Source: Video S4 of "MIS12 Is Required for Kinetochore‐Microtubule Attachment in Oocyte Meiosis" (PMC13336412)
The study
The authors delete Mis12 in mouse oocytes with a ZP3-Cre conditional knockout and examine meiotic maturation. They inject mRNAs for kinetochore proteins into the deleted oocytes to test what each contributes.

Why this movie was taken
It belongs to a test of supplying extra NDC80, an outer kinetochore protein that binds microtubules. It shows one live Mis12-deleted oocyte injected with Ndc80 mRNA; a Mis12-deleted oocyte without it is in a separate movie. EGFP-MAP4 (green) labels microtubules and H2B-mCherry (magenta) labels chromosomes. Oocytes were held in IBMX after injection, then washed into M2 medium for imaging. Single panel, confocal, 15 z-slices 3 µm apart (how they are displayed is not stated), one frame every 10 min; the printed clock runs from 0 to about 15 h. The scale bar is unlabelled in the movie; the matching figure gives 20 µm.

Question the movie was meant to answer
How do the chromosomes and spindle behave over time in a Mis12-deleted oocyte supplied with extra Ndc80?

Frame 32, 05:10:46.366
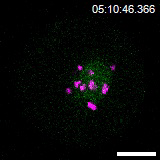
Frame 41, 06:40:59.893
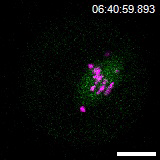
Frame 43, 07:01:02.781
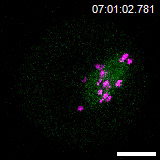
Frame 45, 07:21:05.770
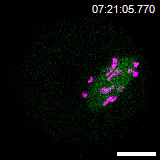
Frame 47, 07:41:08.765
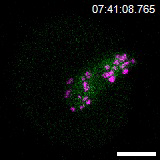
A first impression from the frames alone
Loose meiosis I belt forms without MIS12 when NDC80 is in excess. Seen: from about 5 h 20 min most chromosomes gather across a lengthening EGFP-MAP4 barrel, with microtubules on both sides. According to the notes, the uninjected Mis12-deleted oocyte made no belt before anaphase. Inference: excess NDC80 may bind CENP-T directly and give partial coupling, or may act on the spindle away from kinetochores. A second injected oocyte formed no belt, so expression level or chance could matter.

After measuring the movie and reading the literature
Brief chromosome belt in one MIS12-less, NDC80-injected egg
In one mouse egg cell lacking the kinetochore protein MIS12 and given extra NDC80, most visible chromosomes gathered at the middle of the spindle for about 70-80 minutes and then scattered again before dividing, but one cell cannot show that the extra NDC80 caused it.

One of one mouse oocyte known to lack MIS12 and carry extra Ndc80 mRNA briefly gathered its chromosomes at mid-spindle. That NDC80 caused this is untested, and the paper's own comparison of 12 injected with 15 uninjected oocytes found no improvement in alignment.

What is seen: from frame 33 (5:20) most visible chromosomes lay across a short MAP4 barrel with microtubules on both sides. The share of chromosome signal in the central 40% of the spindle rose from 0.48 to 0.81 and stayed there through frame 40. The control oocyte reached 0.98. None of three uninjected Mis12-deleted oocytes, nor the ambiguously labelled S6, held 0.7 for even two frames, at matched times before division or any other. By chromosome count rather than intensity the contrast is smaller, 0.67-0.73 against 0.42-0.52. The belt is loose: three or four chromosomes stay outside it in each frame.

Two parts of the first description fail. By frames 42-44 the share was 0.55, with chromosomes near both poles. And the spindle barely lengthened while the belt stood; it grew from about 25 to 32 µm from frame 41, as the belt broke up. This looks like gathering without holding. Division was not delayed beyond the range of uninjected oocytes.

What weakens it: this is one episode, picked after seeing it. Only about ten chromosome bodies are resolved, against about sixteen in the other deleted oocytes. At that count, chance is not excluded (8 of 11, p=0.07 to 0.23); treating intensity as 20 bivalents gives p=0.0003 to 0.03. The spindle turned in the image just before the belt appeared, so its start may partly be a change of view; without the z-stack this cannot be settled. A cruder count including very faint peaks showed no belt, but those peaks were mostly speckle.

The supposed second Ndc80 oocyte, S6, is Nuf2 in the main text and Ndc80 in the supplement, so it neither repeats nor refutes.

The source paper reports NDC80 retained and NUF2 lost at kinetochores without MIS12 and proposes CENP-T as NDC80's anchor. In chicken cells, NDC80 fused to CENP-T restores attachment, so a weak effect is plausible; in mouse oocytes, NDC80 parts can aid bipolarity without fixing alignment. The figure panels could not be viewed.

My verdict: a real, transient event in one oocyte, most likely ordinary variation, with about a one in six chance of a weak NDC80 effect. The test is to score central share over time in the 12 and 15 oocytes already filmed.

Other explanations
1. Excess NDC80 gives weak MIS12-independent coupling, for example through CENP-T (about 18%). For: NDC80-Venus reaches kinetochores in Mis12-deleted oocytes; CENP-T binds NDC80 directly (PMC5241120, abstract); NDC80 added to CENP-T restored attachment in chicken cells. Against: 1 oocyte; the paper's null group result; endogenous NUF2 is lost from kinetochores without MIS12; endogenous NDC80 is already retained yet uninjected oocytes made no belt. Untested here: no NDC80 signal or fibre staining.
2. NDC80 acts on spindle shape (about 7%). For: NDC80/NUF2 C-termini promote bipolarization apart from attachment. Against: those rescued spindles still had extensive misalignment; S2 and S6 have equally or more elongated spindles without a belt.
3. Viewing angle or missing planes (about 15%). For: about 10 resolved blobs against about 16 elsewhere; area jump after the belt; image axis rotates about 30 degrees over frames 29-32 just before the belt appears, so the earlier disc might partly be the same belt seen end-on. Against: tilting a uniformly filled ellipsoid leaves the normalised central share at 0.57 (geometry); no added faint off-belt chromosomes were found beyond about one per frame; side-on S2 shows none. Not testable: the z-stack is not supplied.
4. Thresholds or axis choice: rejected.

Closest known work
Nearest opened: PMC13336412 (source, opened): same deletion and treatment, reports no improvement, no belt described. Nearest in mechanism, PMC8844409 (opened, passages): in chicken DT40 cells NDC80 fused to CENP-T restores attachment without MIS12-NDC80 binding; differs in being tethered, mitotic and lasting. PMC7253481 (opened, passages): in Ndc80-deleted mouse oocytes, NDC80/NUF2 parts restore bipolarity while misalignment persists. Abstracts only: PMC5241120, PMC4569735 (CENP-T binds NDC80), PMC5342138 (Spc24 knockdown, misalignment and fast meiosis I). Left as new: only that 1 Mis12-deleted, Ndc80-injected mouse oocyte showed a partial belt for about 70-80 min that broke up as the spindle lengthened; 7 searches returned no such report.

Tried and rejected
Display threshold as the cause (nine settings). A belt to frame 44 (lost by 42). A lengthening barrel as its setting (lengthening accompanies its loss). S6 as a failed Ndc80 replicate (label conflict). Any-blob count at cutoff 10: it gave no belt in S4 (0.38), but it mostly counted background speckle (S6 57 blobs). Blob counting as main statistic: merged bivalents drop to 5-7 blobs even in the control, so intensity share was preferred and both are reported. Restored delay of division: S4 separates at about 7:21-7:41, within the uninjected range (about 6:00 in S7 to about 8:00 in S2) and well before the control (about 10:30).

